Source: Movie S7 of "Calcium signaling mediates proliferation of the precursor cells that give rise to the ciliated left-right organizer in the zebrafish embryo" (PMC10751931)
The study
The authors use drugs and live imaging in zebrafish embryos to study dorsal forerunner cells (DFCs), the precursors of Kupffer's vesicle, the ciliated left-right organizer.

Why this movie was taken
To image calcium in a live Tg(act2b:GCaMP6f); Tg(sox17:EGFP-caax) embryo treated with 100 µM cyclopiazonic acid, an inhibitor of the SERCA calcium pump, at 60% epiboly for 60 min. DFCs were imaged at 70% epiboly. GCaMP6f is in all cells and brightens when calcium rises; EGFP-caax outlines DFC membranes. Both appear in one colour scale (black-blue-cyan-white, 0 to 255). Single panel, spinning disk confocal, maximum projection of the whole DFC cluster. 40 frames, about 15 s apart; the clock (h:min:s.ms) runs from 0 to about 9 min 45 s. Scale bar 10 µm. Orientation is not labelled.

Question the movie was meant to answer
How does the calcium signal behave over time in DFCs and surrounding cells of a drug-treated embryo?

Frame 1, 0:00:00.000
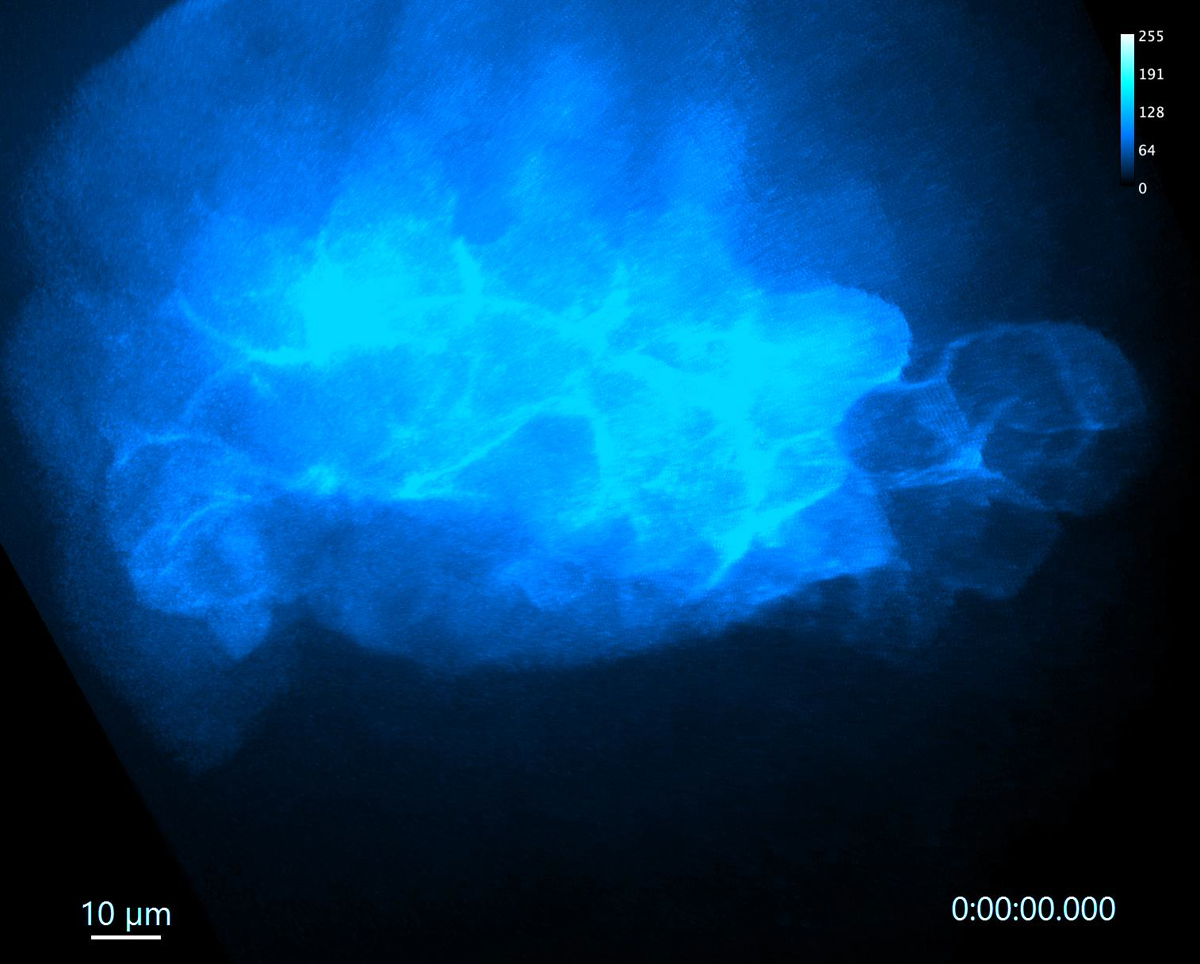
The dorsal forerunner cells (DFCs) form a cohesive cluster that, in normal zebrafish gastrulas, travels vegetally just ahead of the dorsal blastoderm margin and later builds Kupffer's vesicle, whose cilia help set left-right asymmetry. Like other cells, DFCs keep cytosolic calcium low partly because SERCA pumps it into the endoplasmic reticulum, and stores filled this way can release it in brief transients. Cyclopiazonic acid blocks that pump, so calcium leaks from the stores and may stay raised in the cytosol, while the emptied stores may no longer support normal transients. The movie asks which pattern follows.

Here the DFCs are still packed together, with EGFP-caax tracing their curved borders and junctions. Signal is uneven: the cluster's core is bright across cell interiors as well as borders, whereas a few DFCs at one end have clear outlines but dim interiors, suggesting lower cytosolic calcium there. The broad, hazy signal beside the cluster probably comes from GCaMP6f in neighbouring blastoderm cells, and the dark region opposite is probably over the yolk.

Because both reporters share one scale and the projection stacks overlapping cells, bright borders cannot be read as calcium, and one frame cannot separate sustained elevation from a passing transient.

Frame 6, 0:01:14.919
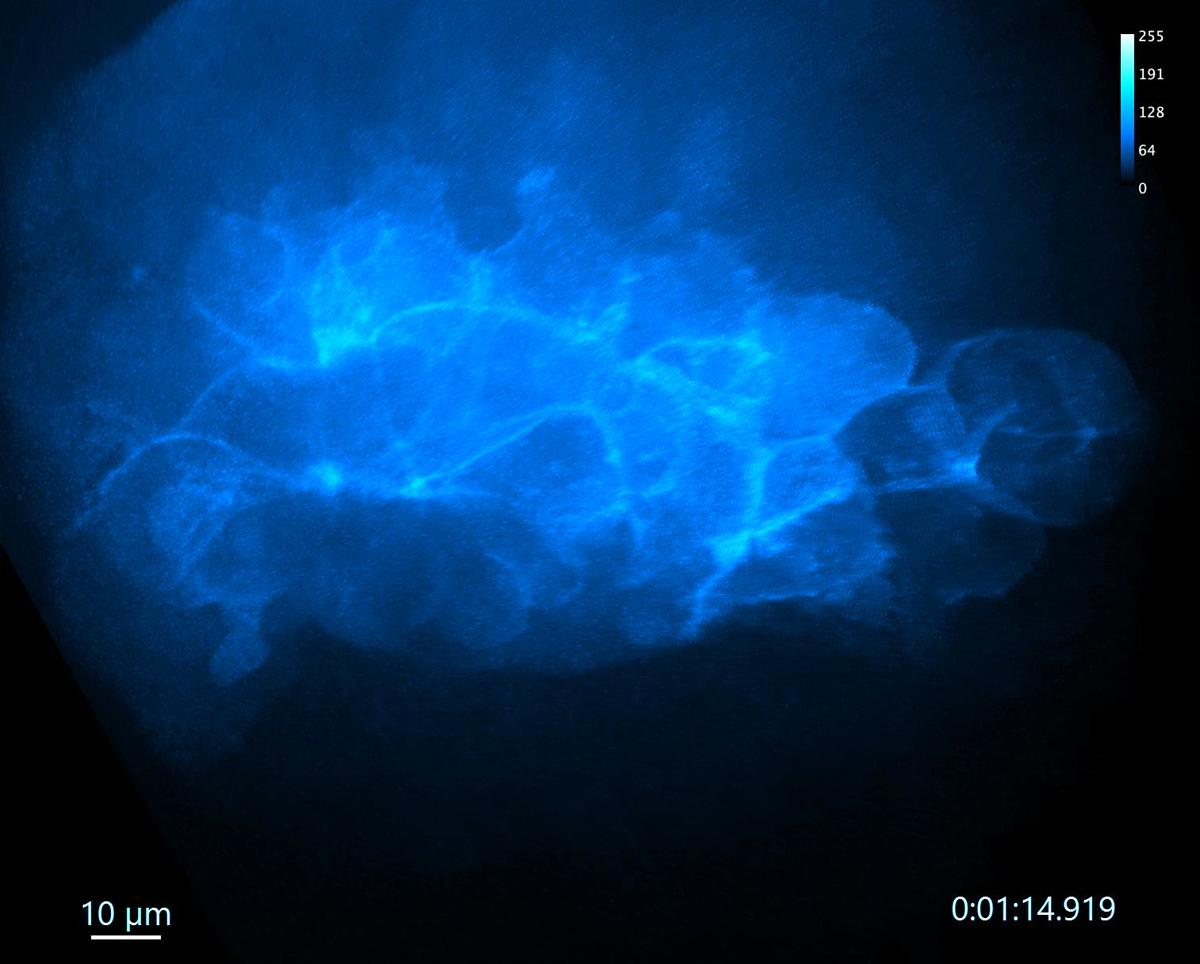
The DFCs' cytosolic calcium is probably falling from an elevation already under way at the first frame. Signal drops by about 30% in the core and in the hazy neighbouring tissue, most steeply in the first 15-30 s and then more gradually, while many EGFP-caax borders persist and stand out better. The initially dim DFCs at one end lose only about 15% and keep their outlines largely intact, so a focus shift or equal bleaching everywhere fits poorly. Faster bleaching of bright, calcium-bound GCaMP6f could still contribute.

If SERCA is blocked, the cells would have to clear calcium by other routes, probably plasma-membrane pumps and exchangers and mitochondria. The core remains brighter than the dim end cells, so a raised baseline is possible, but overlapping cells add signal there too. Because the rise was not recorded, its trigger is unknown.

The DFCs stay joined and the cluster barely moves. At the end opposite the dim cells, a lobe facing the yolk pushes out about 6 µm by 0:45-1:00 and then narrows at its base, probably a protrusion being remodelled.

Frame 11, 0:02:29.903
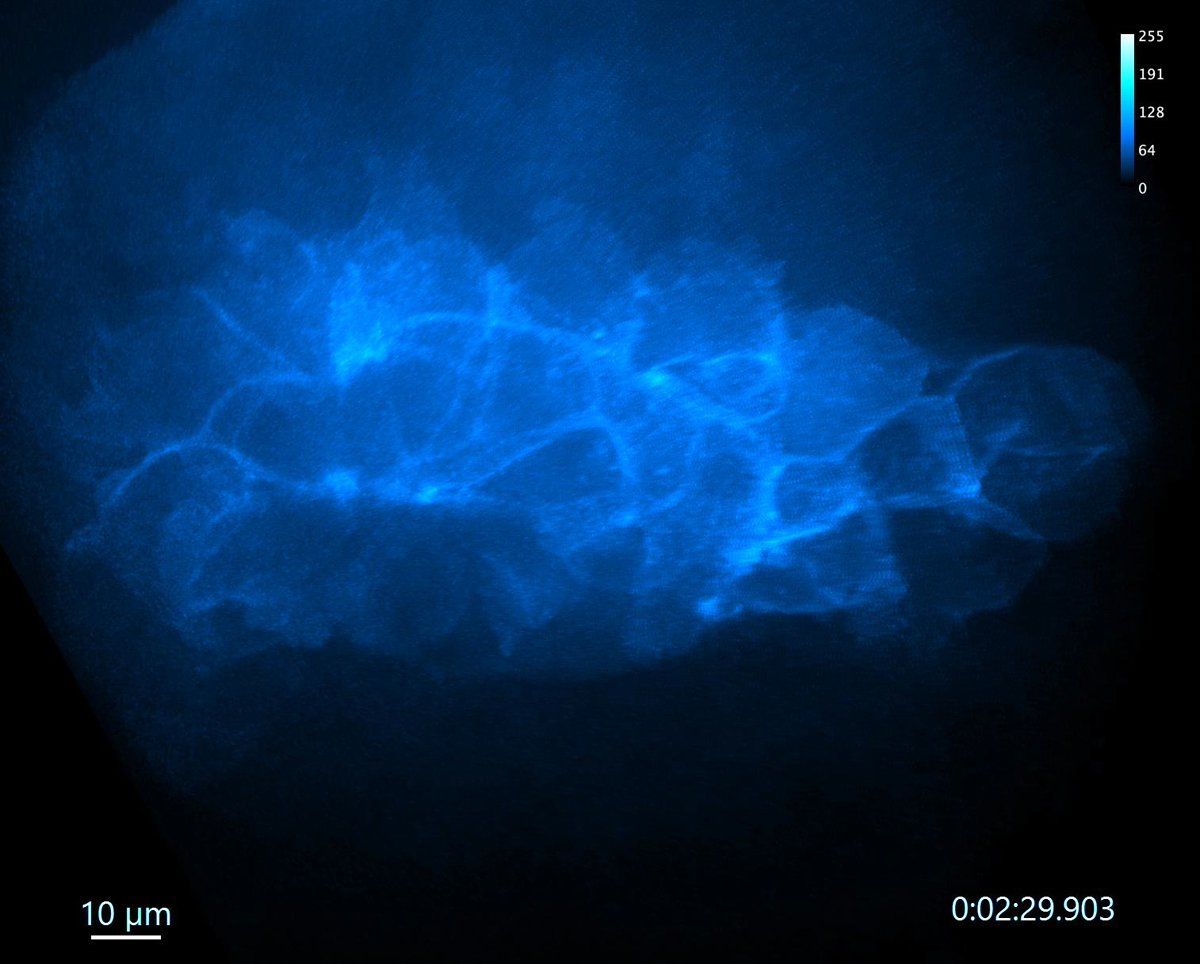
The DFCs and the neighbouring blastoderm keep losing GCaMP6f signal slowly and together, by a further 15-25%, with no visible rebound or new single-cell flash, so cytosolic calcium is probably still settling toward a lower level. GCaMP6f itself responds within about a second, so a decline lasting minutes would reflect slow clearance, as expected if SERCA is blocked, rather than sensor lag. The EGFP-caax borders also dim somewhat, partly because they sit over fading cytosol, and bleaching could account for a share of this later, gradual loss. At 2:30 a faint patch on the yolk side, beside the end opposite the dim cells, brightens by roughly 10%; it is too weak and blurred to assign to a cell layer or to calcium.

Core interiors now look darker than their outlines, so less of the core's brightness can be called a sustained calcium elevation.

The cells remain mechanically active. The yolk-facing lobe is drawn back into the margin within about 15 s of its narrowing, with no detached fragment visible, which supports protrusion remodelling. Other edges reshape too, including a pointed extension facing the yolk. The joined cluster also begins to shift, the core by about 2.5 µm yolkward and toward the dim cells.

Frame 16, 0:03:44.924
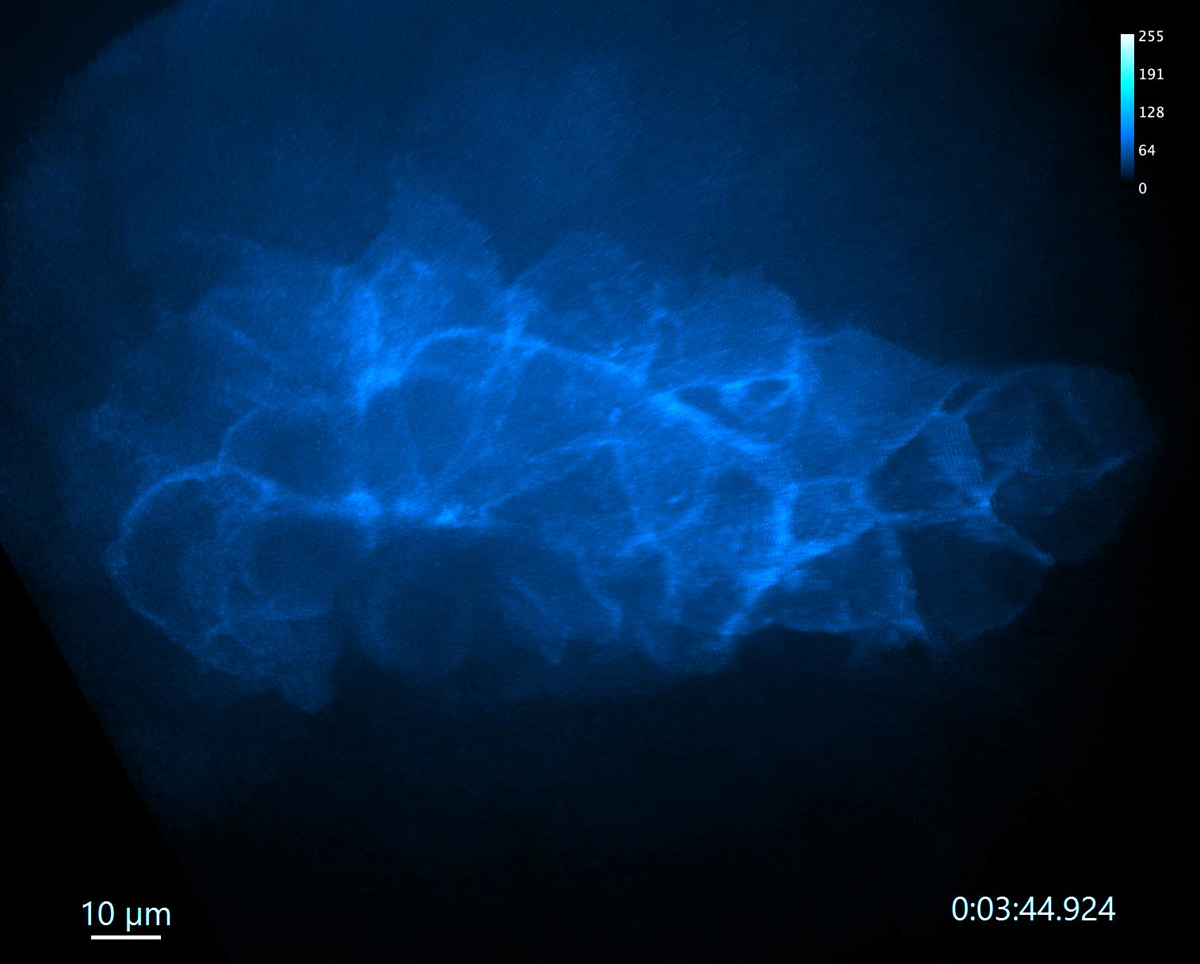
The DFCs and blastoderm neighbours still produce no visible calcium transient, and their GCaMP6f signal keeps sinking slowly and together. That fits cytosolic calcium approaching a low, quiet baseline, as expected if SERCA block has emptied the stores that feed transients. Bleaching could now explain much of this gradual dimming, however, and flashes shorter than the 15 s sampling could be missed. The faint yolk-side brightening spreads along the margin at 2:45 and fades by about 3:30; a weak signal in surface or yolk layers is possible, but so is a change in tissue overlap. At the end opposite the initially dim cells, interiors are now nearly as dark as in those cells, with EGFP-caax outlines still clear, so the early difference between the two ends was at least partly temporary.

The cluster has shifted roughly 3 µm toward the yolk while staying joined, which could be vegetal migration, though embryo drift is not excluded. It also moves along its axis toward the dim cells, by about 2.5 µm in the core but only about 1 µm among the dim cells, so it shortens slightly. On the yolk-facing edge, a rounded lobe appears, recedes, and another pushes out within about a minute. These are probably short-lived protrusions or blebs, showing that local membrane and cortex activity continues without visible calcium flashes.

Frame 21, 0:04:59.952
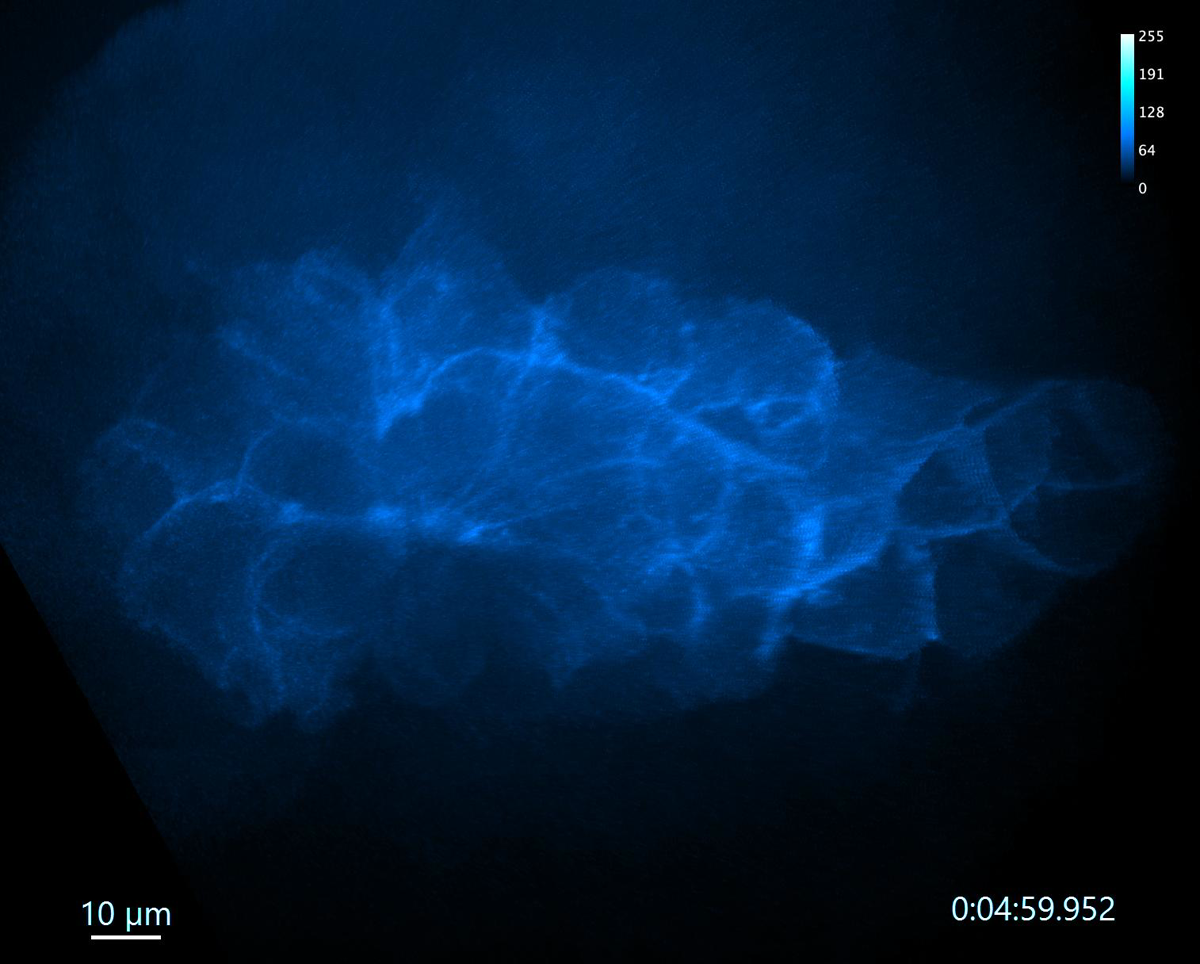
The DFCs and neighbouring blastoderm cells stay in a quiet calcium state: no cell flashes or rebounds, and GCaMP6f signal only creeps lower across cluster and tissue. The EGFP-caax borders fade as well, so bleaching probably accounts for much of this late dimming, and a true further fall in calcium is hard to show. The silence fits stores too empty to support transients, but without a control here it cannot be assigned to SERCA block.

Actin-driven shape changes evidently do not need visible calcium flashes. The yolk-facing lobe thins into a finger within 15 s, becomes a blunt lobe by the next time point and flattens into a ragged edge by about 4:30, again like a short-lived protrusion. The cluster's middle moves about 4 µm, partly yolkward and partly toward the initially dim cells, whose outer tip moves less, so local deformation probably accompanies any drift. Straight membrane strands still converge on bright junctional spots in the core, perhaps folds under tension, and the cells remain joined.

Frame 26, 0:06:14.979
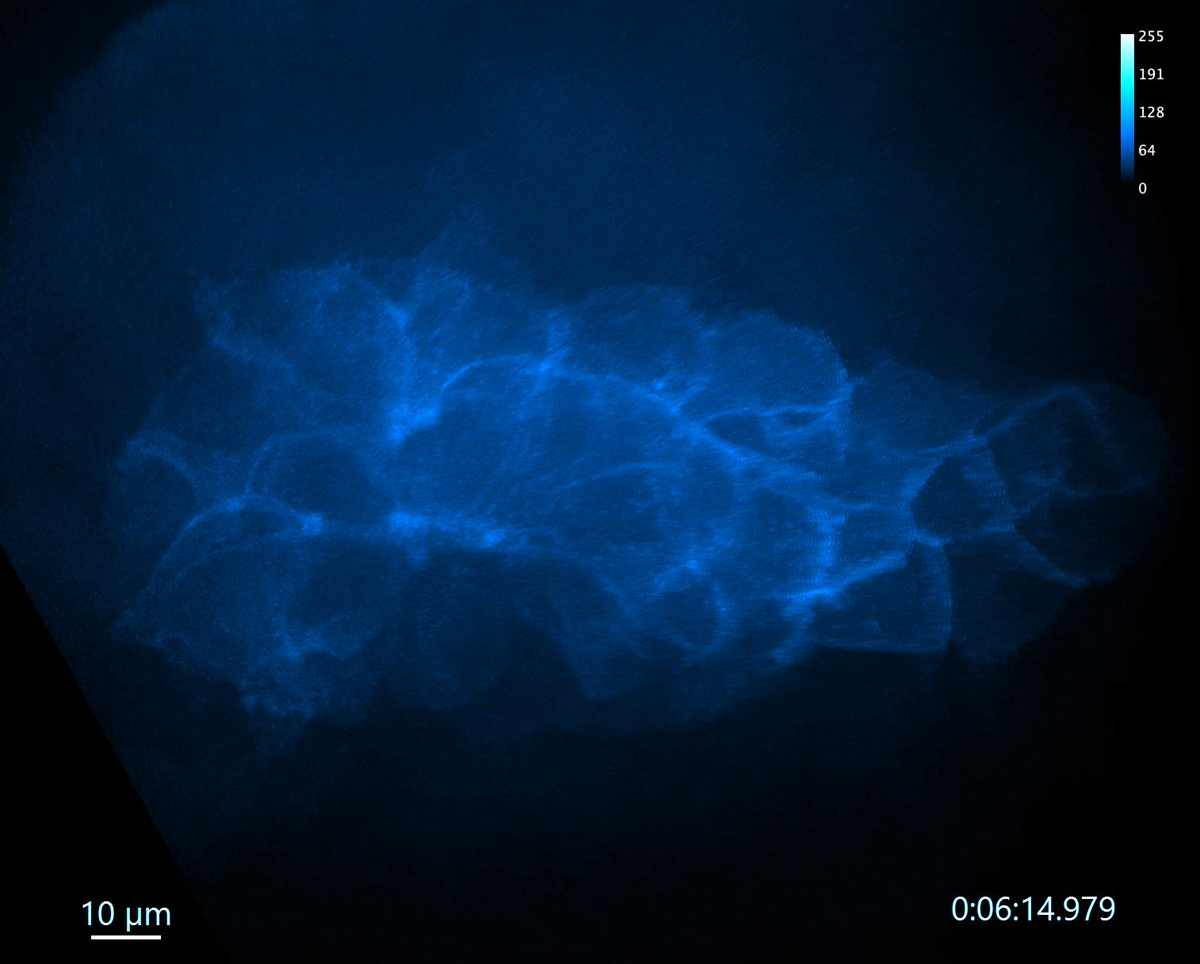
The DFCs and neighbouring blastoderm cells remain calcium-quiet until 6:00: no cell flashes, and signal in cytosol and neighbouring tissue falls by a further 7% or so, which bleaching could explain. At 6:15 the slow fall reverses in one half of the field. The end opposite the initially dim DFCs and the tissue around it become about 5% brighter than the trend, while the half with the dim cells keeps fading. Cell interiors, neighbouring haze and yolk-side background all take part, with a fairly sharp limit, so a weak calcium rise cannot be told from a brief change of illumination during the stack.

The cluster is shortening slightly along its long axis. Cells at the end opposite the initially dim DFCs move about 3-4 µm toward them, the core follows by 2-3 µm, and the far dim tip stays almost still. Uniform drift would not do this, so the cells are probably compacting, although tilting on the curved embryo could also shorten the projection.

Membranes keep remodelling. A pointed extension facing the blastoderm lengthens and then fades, while a rounded DFC border at the moving end becomes angular, perhaps under traction. The core strands blur but their junctional spots persist, so adhesion appears to hold.

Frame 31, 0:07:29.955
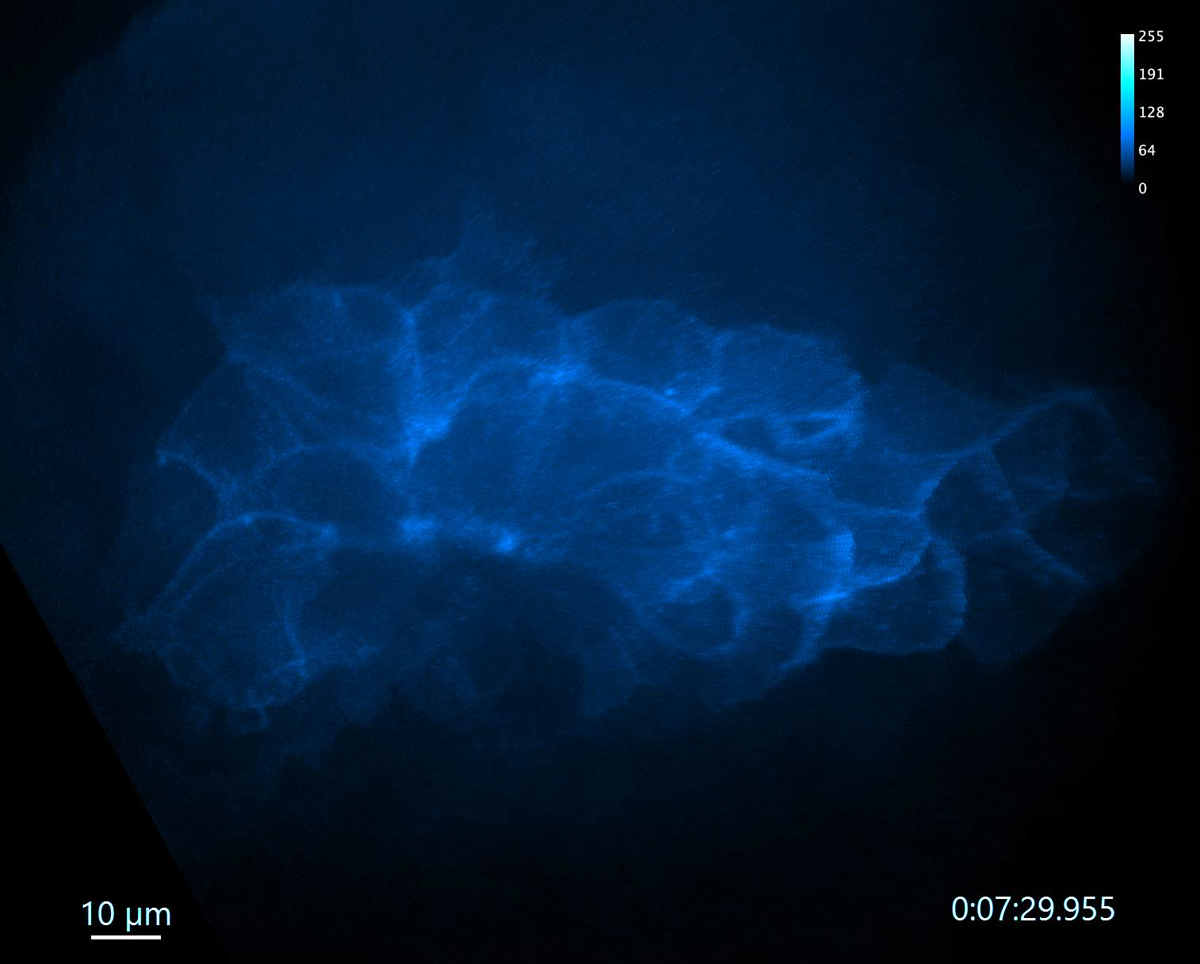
The DFCs and neighbouring blastoderm cells show one field-wide brightening but no single-cell flash. The rise that began in the half opposite the initially dim DFCs covers the whole field by 6:30, at about 9% above trend, fades first where it began at 6:45, and is gone by about 7:15. Core, dim cells, EGFP-caax borders and neighbouring tissue all brighten by a similar fraction, and the yolk-side background at least as much. A change in illumination lasting about three stacks therefore explains it better than a calcium signal, although a weak wave crossing the tissue in 15-30 s is not excluded. Afterwards signal resumes its slow fall, which fits stores unable to refill, although quiet cells with working SERCA could look the same.

The cluster keeps shortening: outer cells at the end opposite the initially dim DFCs shift about 2-4 µm toward them or yolkward and the core follows by about 2 µm, while the dim tip barely moves. The lower, yolk-side tip of the moving end also stays put, so this end is deforming rather than sliding as a block, favouring real cell rearrangement over tilt.

Next to the dim cells, straight DFC borders become rounded midway through the interval, perhaps because tension relaxes or neighbours push in. The blastoderm-facing extension regrows and becomes jagged, so its earlier fading was not a final retraction. The bright core junctions persist and the cells stay joined.

